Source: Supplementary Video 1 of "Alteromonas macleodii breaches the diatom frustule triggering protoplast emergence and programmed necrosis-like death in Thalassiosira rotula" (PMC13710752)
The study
The authors grow the marine diatom Thalassiosira rotula together with the marine bacterium Alteromonas macleodii and ask how the bacterium affects the diatom, using microscopy, cell counts and gene expression in both partners. Diatoms live inside a rigid silica shell, the frustule, made of two halves called thecae; T. rotula cells are normally cylindrical.

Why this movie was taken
It follows individual diatoms over time in co-culture. It shows four T. rotula cells (strain CCMP 3096) with A. macleodii ATCC 27126. Standard co-cultures received about 1 million bacteria per mL, roughly ten per diatom, in L1 seawater medium at 14 °C with a 12:12 h light:dark cycle. This is a single panel of greyscale transmitted-light microscopy, with no fluorescent marker. The clock at top left gives time since the start of co-culture in hours:minutes and runs from 00:00 to 09:00 over 208 frames; the frame interval for this clip is not stated. Scale bar 20 µm.

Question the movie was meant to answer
Do the shape, contents and shell of individual diatom cells change during co-culture with the bacterium, and if so how, when and in which cells?

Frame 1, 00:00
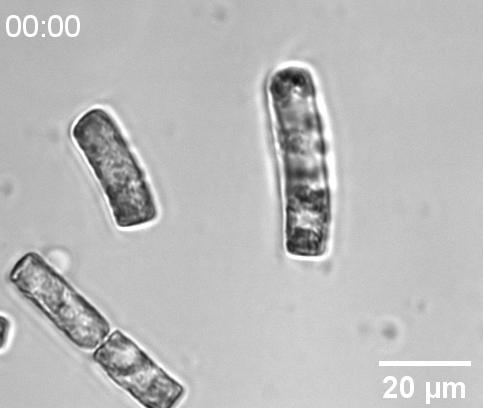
*Thalassiosira rotula* is a centric diatom whose protoplast, with its plastids, nucleus and large vacuole, lives in a silica box made of two thecae that overlap at the girdle. In diatoms generally, a cell lengthens along its axis by adding girdle bands that let the thecae slide apart. It then divides across the middle, and each daughter builds a new valve inside the parental shell, so the rigid wall fixes width and permits growth mainly in length. *Alteromonas macleodii* is a motile heterotroph that can live on organic matter released by algae. The experiment asks whether its presence disturbs this coupling of protoplast and shell.

At the start, all four diatoms are still straight-sided or gently curved cylinders, and the protoplasts appear to fill their shells. Two cells sit end to end, probably sisters from a recent division. The solitary cell, about 26 µm long, has evenly granular contents. The longest cell, about 42 µm, is slightly bent, and its dense material, probably plastids and cytoplasm, is gathered at the ends and in transverse bands separated by clearer, probably vacuolar, regions. It may be far advanced toward division, or already unusually organised; one frame cannot decide. No bacterium can be identified with confidence, so contact with the diatoms cannot be judged.

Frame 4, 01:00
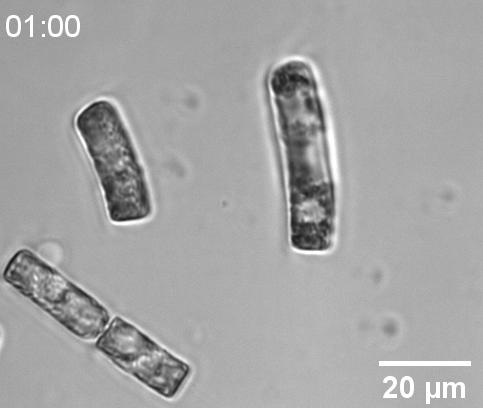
Over the first hour the diatoms keep their shells unchanged, while their protoplasts rearrange inside. In the longest cell, the transverse bands of the middle region shift and merge within about 20 minutes, leaving a larger clear, probably vacuolar, space near mid-cell; the dense material at both ends stays put. Such mobility suggests plastids and cytoplasm moving around a vacuole, and argues against those bands being fixed division walls, though it doesn't exclude a cell preparing to divide. In the longer sister, a dark bridge across mid-cell becomes clearer between two lighter regions. It may be cytoplasm holding the nucleus, but the pair also pivots, so a changed viewing angle could contribute.

Cell lengths stay at about 42 µm in the longest cell and 26–27 µm in the solitary one, with no clear detachment of protoplast from shell. Organelle movement is normal in diatoms, so this isn't yet evidence of a bacterial effect. Small specks come and go in the medium, possibly bacteria, but none visibly stays attached.

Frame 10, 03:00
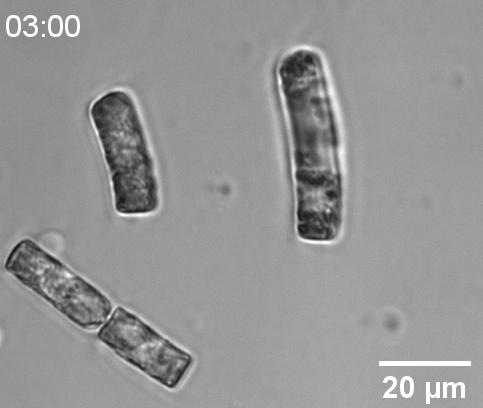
The diatoms are still reshuffling their protoplasts inside shells that hold their form; three hours of co-culture have produced no visible swelling, collapse or loss of contents. In the longest cell, dark strands and bands in the middle region form and disappear from one 20-minute view to the next, as expected if plastids and cytoplasmic strands move around a large vacuole. The dense end caps persist, as does one band about a third of the way in from the flatter end, which looks straighter and spans the cell by 03:00. This could be a cytoplasmic bridge, perhaps carrying the nucleus, or an early partition, but its off-centre position makes ordinary mid-cell division less likely.

The longer sister's mid-cell bridge has blurred into mottled contents, weakening the idea of a stable nuclear bridge. The longest and solitary cells remain about 42 and 27 µm long, so neither is measurably elongating. Without a bacteria-free control, this motility can't be attributed to *Alteromonas*, and no attached bacteria are evident.

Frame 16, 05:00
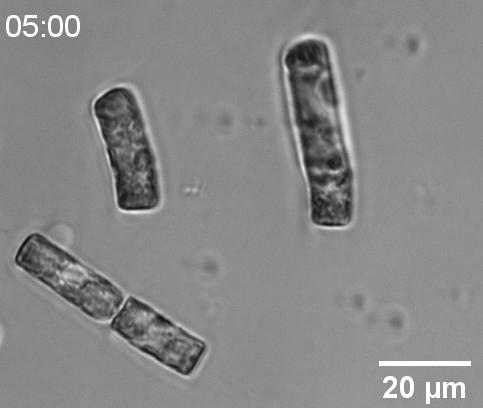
The longest diatom is reorganising its protoplast more deeply, and its outline may now be starting to change. The off-centre band held until about 03:40, then by 04:00 broke into oblique strands and dark clumps, probably plastids and cytoplasm shifting around the vacuole. This weakens the early-partition idea I raised at 03:00. By 05:00 dense granular material fills most of the formerly clear zone near the flatter end, and a new pale transverse line bounds it. At that level one flank steps inward, a feature only hinted at by 04:40. The two thecae may be tilting or slipping at the girdle, or the protoplast may be drawing in locally; a slight roll of the curved cell could also produce the step, so it has to persist to count. Length stays near 42 µm.

The longer sister intermittently shows a rounded contour in the half facing its partner, perhaps a vacuole boundary. The other shells look intact, and no contents have clearly escaped.

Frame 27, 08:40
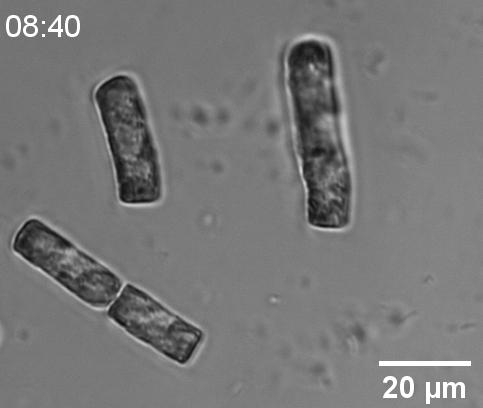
The longest diatom now appears to carry a lasting shape defect. The inward step on one flank, about a quarter of the way in (roughly 9–11 µm) from the flatter end, is present in every view since 05:00 while its contents keep moving, so a passing roll is unlikely. Probably the two thecae are misaligned at the girdle, or the wall is deformed there. Length stays near 42 µm. The pale line at that level fades by 08:40, which argues against a new partition, and granular material has replaced much of the clear space.

In the longer sister, the rounded contour facing its partner has become persistent, probably a vacuole or plastid-bounded compartment, and the mid-cell clear region shrinks. Its partner keeps a thin oblique inner line near its free end, either local protoplast retraction or a theca edge. The solitary cell creeps from about 27 to 28 µm, possibly girdle growth. No contents escape. By 08:40 more specks surround the cells, including a few rods about 3 µm long that are probably bacteria, but none is clearly attached.

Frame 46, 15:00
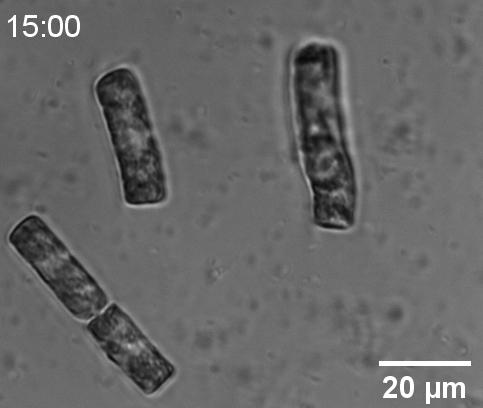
The diatoms stay alive and active, but the longest cell's shell defect worsens. Through hours of changing contents its flank step persists, and by 15:00 the opposite flank bulges just before it, so the end segment sits offset from the rest. With length steady near 41 µm, this fits tilting thecae or a bent girdle better than normal elongation. Rounded contours, probably vacuoles or plastid-bounded compartments, appear at its far end around 12:00–14:00, then near the step by 15:00; whether one body moved is unclear.

The solitary cell has grown from about 28 to 30 µm at nearly constant width, making girdle extension more likely and showing that co-culture has not stopped growth in every cell. The longer sister's compartment, which I called persistent, is clear at 09:40 but no longer distinct by 12:00, so it was transient. Its partner loses the oblique inner line, weakening the retraction idea, but shows slight mid-flank unevenness, perhaps a theca edge.

Meanwhile the medium fills with several times more specks and short rods by 12:00 than at 08:00, probably multiplying *Alteromonas*. No diatom contents clearly escape, and no bacteria are clearly attached.

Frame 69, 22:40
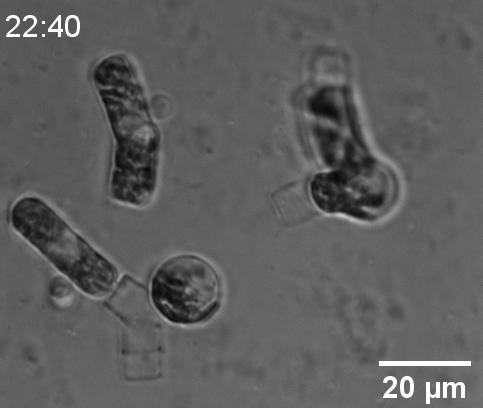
The diatoms are now leaving their shells. The short sister bends by 17:00 at the mid-flank where I noted unevenness at 15:00, then hinges further. By 19:20 a membrane-bounded bleb protrudes at the hinge; the protoplast pulls back from the far shell end by 20:20, and by 21:20 all of it lies outside as a sphere about 14–15 µm across, beside two empty thecae. Probably the girdle joint fails and turgor pushes the protoplast out. The sphere keeps its plastids and an intact outline through 22:40, so this is not simple bursting; its estimated volume slightly exceeds the former cell's, suggesting water uptake.

The longest cell follows abruptly after 21:20: it folds sharply, and its protoplast vacates both ends and bulges between angled thecae. The solitary cell, now about 33 µm, kinks at mid-cell, so the elongation I read as growth may partly have been thecae separating. A vesicle sits on its flank at the kink site from 20:00, and its protoplast briefly rounds away from the shell end at 20:20–20:40 before refilling it, as if a small opening there relieved pressure. The longer sister stays cylindrical but has rounder ends. Bacterial enzymes, stress or a sexual stage could underlie this; no attached bacteria are clear.

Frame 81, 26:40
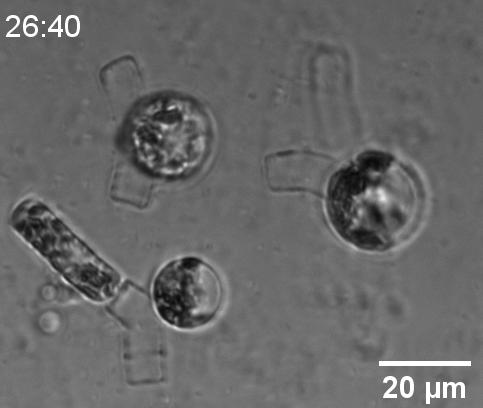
Two more diatoms finish leaving their frustules, and the same sequence recurs: the shell bends, opens at the bend, and the protoplast rounds up outside. The longest cell has emptied its longer theca by 23:20, but a plug stays in the shorter one until about 24:40 and slips out by 25:20. The solitary cell, still only kinked at 23:20, bulges between separated thecae at 24:00 and is spherical by 24:40, exiting where it had kinked. The longest cell opened about 16 µm from its flatter end, near the flank bulge but some 7 µm closer to mid-cell than the early inward step. That step therefore lay on the wall of the shorter theca rather than at the joint that finally parted; it was probably an early sign of a strained shell, not the opening itself.

The spheres measure about 21–22 µm (longest) and 19–20 µm (solitary), not far from double their estimated cylinder volumes, whereas the first stays near 15 µm. Probably vacuoles take up water once the wall no longer restrains them, and a flexible envelope prevents lysis. Plastids remain and shift to one side. Auxospore-like swelling remains possible, but no gametes or new shell are evident.

The longer sister stays enclosed, with increasingly mottled contents. Bacterial attachment remains unclear.

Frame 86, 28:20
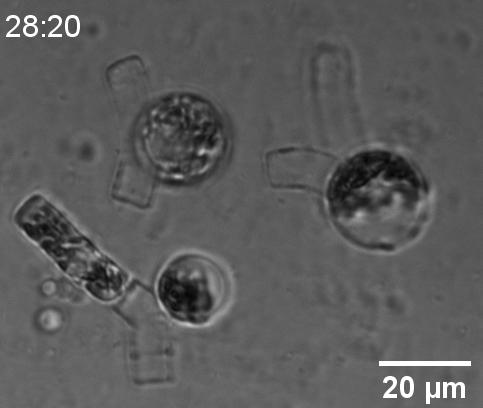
The freed protoplasts remain alive and internally active, but swelling has largely stopped: the spheres hold near 22 µm (longest cell), 19–20 µm (solitary) and 15–16 µm (short sister). Water uptake has probably come into balance with the resistance of a flexible envelope or with osmotic adjustment. In the longest cell's sphere, plastids spread from one side into a peripheral ring by 27:40, then gather in one half by 28:00, leaving a clear, probably vacuolar, half; they partly spread again by 28:20. Cytoskeleton-driven transport around the vacuole could do this, though the unanchored sphere may also roll. The short sister's plastids likewise change position and clump, so the one-sided arrangement I noted is not fixed.

The empty thecae keep their form, favouring separation at the girdle over wholesale silica dissolution. The longer sister remains enclosed, but its contents collect toward both ends and a faint mid-flank irregularity appears by 28:20, possibly the start of the same bend. No new shell or clear bacterial attachment is visible.

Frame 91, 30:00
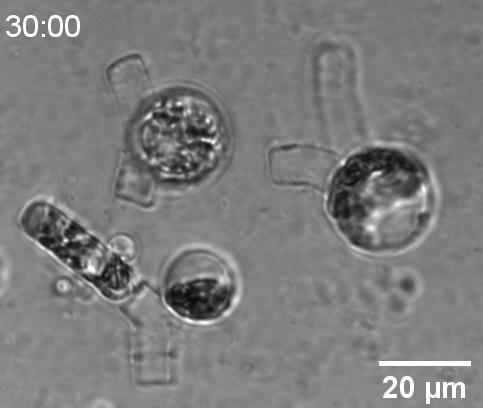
The longer sister, the only diatom still enclosed, may now be opening its shell. A clear, rounded bleb lies against its flank toward the end facing its former partner. It is faint at 28:40, indistinct at 29:00 and 29:40, and about 6 µm wide and sharp by 30:00. A separate free vesicle is visible at the same time at 29:20, so the bleb isn't that vesicle drifting over. Probably membrane or a vacuolar lobe is pushing through a weakened girdle, but with no plastids inside and an intermittent outline, an adhering vesicle remains possible. The shell hasn't hinged yet. Inside, plastids condense into discrete clumps, and a bright, probably vacuolar, compartment lies beside the dense end near the bleb.

The freed protoplasts still reorganise at nearly constant size. The short sister's plastids settle against one side by 29:20, spread, then settle again by 30:00, leaving a clear half. In the longest cell's sphere they extend around the periphery, with pale strands crossing the interior. Both patterns fit mobile plastids around a large vacuole. None of the spheres shows a new shell.

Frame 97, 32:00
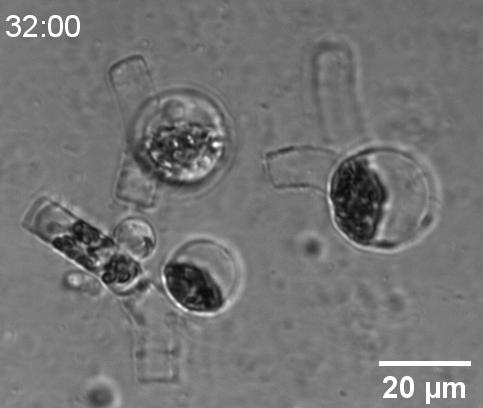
The longer sister is now coming out of its shell, the last of the four to do so. The flank bleb stays in place in every view and widens from about 6 to 9 µm, mostly after 31:00. Granular material and a small dark body, possibly a plastid, enter it by 32:00. Over the same period the protoplast draws back from the shell's far end, exposing an empty, square-cornered theca tip by 31:40–32:00. This coupling makes the adhering vesicle I left open at 30:00 unlikely. The bright compartment beside the bleb shrinks as the bleb grows, so vacuole probably leads the way, pushed by turgor through a gap at the girdle, while most plastids lag inside. The two thecae have not clearly hinged, so opening does not require an obvious bend first.

The freed protoplasts keep their size and gather plastids: those of the longest cell condense into one half by 31:40, leaving a large clear, probably vacuolar, half; the solitary cell's cluster also compacts and shifts. Active transport or rolling could contribute.

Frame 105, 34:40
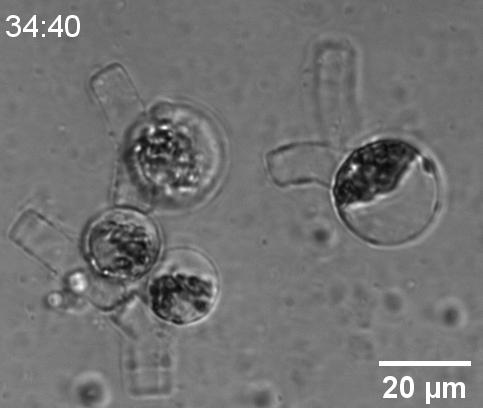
The longer sister has completed its escape, so all four diatoms have now left their frustules. The protoplast empties the shell in order: the end nearest its former partner is clear by 33:00 as the bleb enlarges, and the far theca is vacated by 33:20. A tapered, plastid-rich plug then stalls behind a narrow neck at the opening through 34:00, making a dumbbell, before the lobes merge into a sphere by 34:20. The dense contents probably resist squeezing through the girdle gap, much as the longest cell's last plug did; turgor and rounding by surface tension could finish the release. The thecae left behind are separate and open.

The new sphere measures about 17 µm, above the cylinder's estimated volume, suggesting water uptake. Its outline is intact and its plastids are retained, so this is escape rather than lysis. The short sister's older sphere has meanwhile begun to swell again, from about 15 µm at 28:20 to nearly 17 µm by 34:40.

Plastids in the longest cell's sphere and in the short sister's shift position as coherent masses, which rolling could explain as well as transport. No new shell is visible.

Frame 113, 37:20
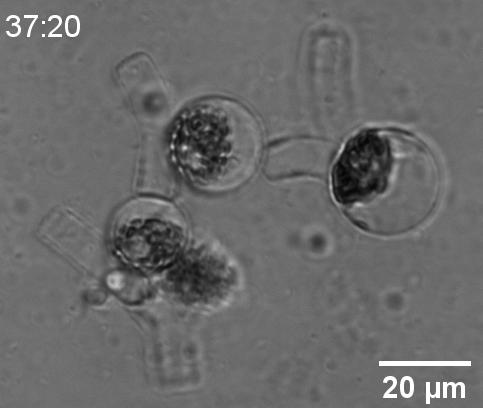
The first escaped protoplast has now died: the short sister's sphere lyses between 36:40 and 37:00, nearly 16 hours after leaving its frustule. It had been swelling slowly, from about 15 µm at 28:20 to about 17 µm at 36:40, when its outline is still sharp and its plastids, though loosening, are still on one side. By 37:00 the outline is gone and a dark cloud spreads out, surrounded by fine specks that thin with distance. Probably continued water uptake stretched the envelope until it ruptured abruptly, so escape from the shell only postponed lysis for this cell.

The specks may include cell debris, but *Alteromonas* swarming to released organic matter is likelier: a companion recording from this study shows these bacteria making a similar halo around a lysed *T. rotula* cell, and another *Alteromonas* swarmed a diatom within about 10–20 minutes (PMC10653928). By 37:20 the medium has cleared and a compact, fuzzy-edged mass remains where the cell was, which fits bacteria crowding onto remains but doesn't prove it.

The other three spheres stay intact. In the longest cell's, small dark bodies change place relative to the main plastid mass, so rolling alone can't explain the movement.

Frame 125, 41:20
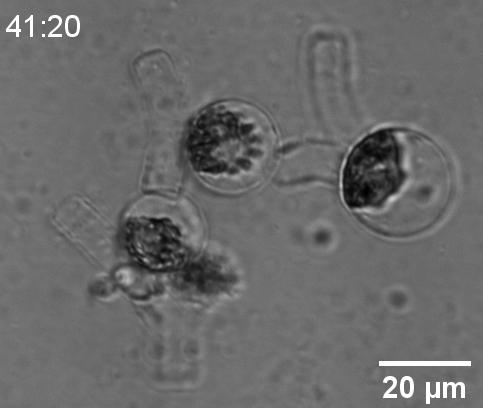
The three surviving protoplasts remain intact and active while the remains of the lysed sister waste away. Those remains shrink from about 16 to 13 µm across and thin out without a renewed cloud of specks. This fits degradation by bacteria feeding on them, but slow dispersal or settling could look the same, since individual *Alteromonas* cells aren't resolved.

In the longest cell's sphere, plastids stay packed in one half behind a sharp boundary, while one or more small dark bodies appear at changing places around the clear half. These may be stray plastids carried in thin cytoplasm lining a large vacuole, so transport probably still works there. This sphere now measures about 24 µm, suggesting slight further water uptake since 28:20.

The solitary cell's plastids loosen, regroup to one side by 40:40, then form a ring of separate discs around a paler centre by 41:20, possibly the nucleus. The longer sister's plastids also shift. No surviving sphere shows new shell or division.

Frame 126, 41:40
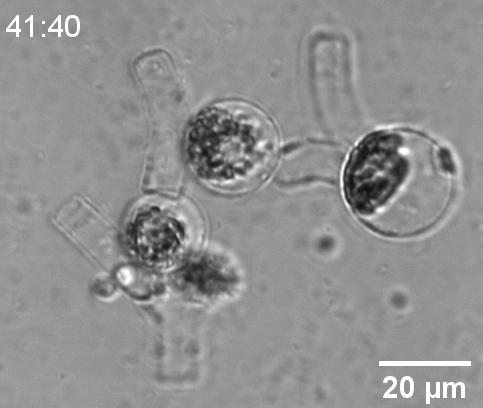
The three surviving protoplasts keep moving their plastids within 20 minutes, and the longest cell's sphere now supports the idea of a large vacuole lined by thin cytoplasm. At 41:20 one small dark body lay blurred over its clear half; at 41:40 a sharp, flattened body, about 3 by 5 µm, is pressed against the inside of the envelope, on the side away from the main plastid mass. If it is the same body, it probably stayed in the cortical layer and is now seen edge-on, as a plastid or small plastid group would be. The main mass also draws into a smoother, lens-like form with pale gaps.

The solitary cell's separate discs merge into a granular ring, still around a paler centre, while the longer sister's plastids gather into a rounder cluster. The brighter exposure means paler plastids can't be read as pigment loss. Sphere sizes and the dead sister's remains are essentially unchanged.

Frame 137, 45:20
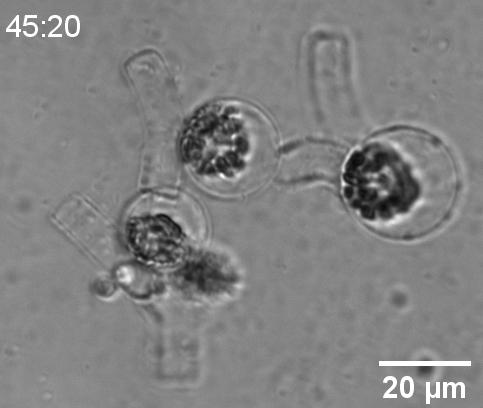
The three surviving protoplasts now share one layout: plastids packed on one side and a large clear, probably vacuolar, space on the other. The longer sister gets there first, its central cluster becoming a compact off-centre oval by 42:20, loosening around 44:00 and tightening again. The solitary cell's granular ring resolves into discs gathered at one side by 45:20. In the longest cell, the lens-like mass rounds up into a rosette of discs around a paler centre.

That second rosette makes plastids clustering around the nucleus more plausible, as stressed centric diatoms such as *Pleurosira* are known to do, but no nucleus is resolved. All three masses lean the same way, so a shared cue such as light or settling could contribute.

The longest cell's flattened cortical body is gone from its place; smaller bodies appear at varying points along the envelope, consistent with transport or rolling. Envelopes hold, with little size change. The dead sister's remains stay about 13 µm, so their breakdown has slowed. No new shell appears.

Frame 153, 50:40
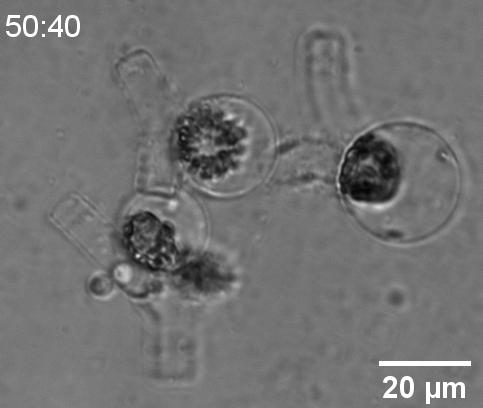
The longest cell's protoplast is slowly enlarging while its plastids condense. Its sphere grows from about 24–25 to 26 µm, probably through vacuolar water uptake, so the size plateau I described at 28:20 was not final. Over the same hours the plastid mass shrinks from about 17 to 13–15 µm across, and its rosette of discs becomes a dense, smooth-edged lump. Tighter clustering around the nucleus or plastid deterioration could both do this, and a changed viewing angle may add to it.

Flattened bodies keep appearing at different places along this envelope while the main mass stays on one side, which favours cortical transport over rolling of the whole sphere.

The solitary cell instead keeps a loose, radial rosette around a paler centre, and the longer sister's plastids spread into a granular cluster around 48:00, then compact again by 50:40. Compaction is therefore not synchronous. All three envelopes hold, no new shell appears, and the dead sister's remains barely change.

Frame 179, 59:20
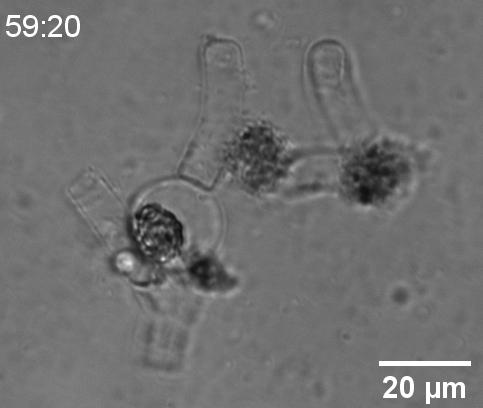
Two more freed protoplasts have died, leaving the longer sister as the only survivor. The longest and solitary cells' spheres, about 26 and 22 µm across, still have intact envelopes at 52:40. By 53:00 both outlines are gone, leaving fuzzy plastid-rich masses that settle to about 12–16 µm across. Their retained, clustered plastids therefore didn't signal lasting viability. Both lysed about 28 hours after escape, probably when an envelope already stretched by water uptake gave way. Lysis of two separate cells within the same 20 minutes suggests a shared trigger: one rupture may have drawn bacteria onto the neighbour or disturbed it mechanically, or both may have met the same stress.

In those same 20 minutes the short sister's old remains lose their fuzzy rim and become smaller and smoother. Attached bacteria may have left for the fresh lysate, though the jolt that shifted the neighbouring thecae could also have stripped loose debris.

The new remains change little from 53:40 to 59:20, so rapid lysis gives way to slow breakdown. Their fuzzy margins could be colonising *Alteromonas* or loosened debris. The longer sister's sphere stays near 20 µm. Its plastids loosen, then compact against the envelope by 59:20, suggesting it is still active. Empty thecae persist, so silica outlasts the cells.

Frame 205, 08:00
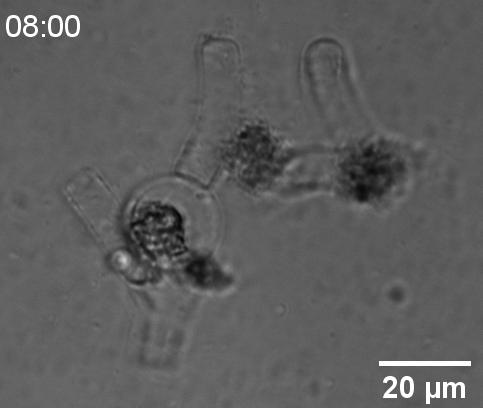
The longer sister's protoplast is still intact and rearranging at 68 h (the clock restarts at 60 h), about 34 h after escape and already longer than the other three lasted. Its plastids go from a compact oval to a lens with parallel rows at 02:20, loosen by 03:40, show a paler centre at 05:00, spread along the envelope by 06:40 and partly condense by 08:00. This repeated change of form suggests active movement around the vacuole, possibly with the nucleus at the hub, though rolling may contribute. The sphere stays near 21 µm, so water uptake is roughly balanced.

A second arc lies just inside the envelope on the plastid side from 03:40 onward. The plasma membrane may be pulling away from an outer coat, or cortical cytoplasm may be seen edge-on; focus could also contribute.

The three sets of remains hardly change, so breakdown is now slow, and the empty thecae persist. No new shell appears, giving no sign of recovery.

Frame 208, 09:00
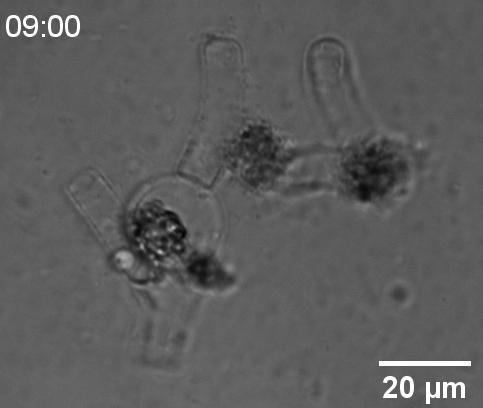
The longer sister's protoplast is still intact at 69 h and still rearranging, about 35 h after leaving its shell. Its plastids go from a dense mass with a sharp edge at 08:00 to a looser, rounder cluster by 08:40, then a berry-like group of separate granules by 09:00. Meanwhile a small body at the envelope, beside the corner of the adjoining theca, holds its position. If it belongs to this cell, the plastids are moving within a stationary sphere, which favours transport over rolling; if it sits outside, it says nothing. Diameter stays near 21 µm, so the envelope still balances water uptake.

The inner arc is clear at 08:00 and 09:00 but indistinct at 08:40, so cortical cytoplasm or focus now seems likelier than a lasting gap beneath an outer coat.

The lysed cells' remains and empty thecae don't visibly change. The movie ends with every diatom shell-less and three dead, without visible shell rebuilding; with no control, it cannot establish that *Alteromonas* caused this.

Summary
*T. rotula* keeps its protoplast inside two thecae joined at the girdle, and turgor presses outward on that joint. For about 19 h all four cells stayed enclosed while plastids and cytoplasm moved around the vacuole and bacteria-sized specks multiplied in the medium. One flank of the longest cell stepped inward from about 05:00, the solitary cell lengthened from 26–27 to 30 µm by 15:00, and the short sister's shell bent by 17:00.

The protoplasts then escaped alive: the short sister by 21:20, the solitary cell by 24:40, the longest cell by 25:20 and the longer sister by 34:20. Girdle failure with turgor-driven extrusion is the likely mechanism. Each rounded into an intact sphere, eventually about 17–26 µm across, that went on swelling slowly, probably by vacuolar water uptake, while its plastids kept rearranging.

The short sister lysed between 36:40 and 37:00, and the longest and solitary cells both between 52:40 and 53:00, leaving fuzzy remains. The longer sister was intact and active at the end, about 69 h because the clock restarts at 60 h. No new shell appeared.

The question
Yes: in all four cells, shape, contents and shell arrangement changed. The movie answers how, when and in which cells clearly, but whether the bacterium caused it only partly.

Cells are cylinders at 00:00. At 15:00 the longest is visibly deformed, while the others remain nearly cylindrical. By 32:00 three are spheres beside empty thecae, and the longer sister is emerging through a flank bleb. At 41:40 plastids are clustered inside the surviving spheres and the short sister is lysed. At the final 09:00 only the longer sister's envelope is intact.

The thecae separate but keep their form, so gross silica dissolution is not seen. A companion time-lapse of the same co-culture shows three cells leaving their shells at about 21–26 h, while a fourth stayed enclosed, so the change is repeatable but not universal. There is no bacteria-free control, and bacterial attachment is unresolved before lysis.

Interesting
1. The shells open at a flank, leaving durable thecae, and the longer sister left without an obvious prior hinge. The longest cell opened about 7 µm from its early flank step, so early deformation need not mark the exit. The girdle, perhaps its organic cement, may be the weak point. Confidence is high for opening between thecae and low for the cause. In other *Alteromonas*–*Thalassiosira* co-cultures, secreted proteins or cell-attached proteases damage the diatom (PMC13059764, PMC10653928). Test with electron microscopy of girdle bands, silica staining, and cell-free bacterial supernatant or protease inhibitors.

2. Naked protoplasts held for roughly 16 to almost 35 h, two of them reaching at least double their estimated cylinder volume. A flexible coat may restrain them, possibly akin to an auxospore wall. Confidence is high for survival and low for identity. Test with polysaccharide stains, membrane dyes, osmotic shifts, sexual-stage gene expression, and transfer to bacteria-free medium to see whether shells regrow.

3. Specks surrounded the first lysed cell, as *A. macleodii* does around a lysed *T. rotula* cell in another recording from this study. Sixteen hours later two other cells lysed within the same 20 minutes, just as the first cell's remains lost their fuzzy rim. Lysis may feed *Alteromonas*, which then moves on to neighbours, or the cells may share a stress or a mechanical jolt. Confidence is moderate that the specks are bacteria and low that they caused the later lyses. Test with fluorescent bacteria, chemotaxis mutants, added lysate and isolated spheres.

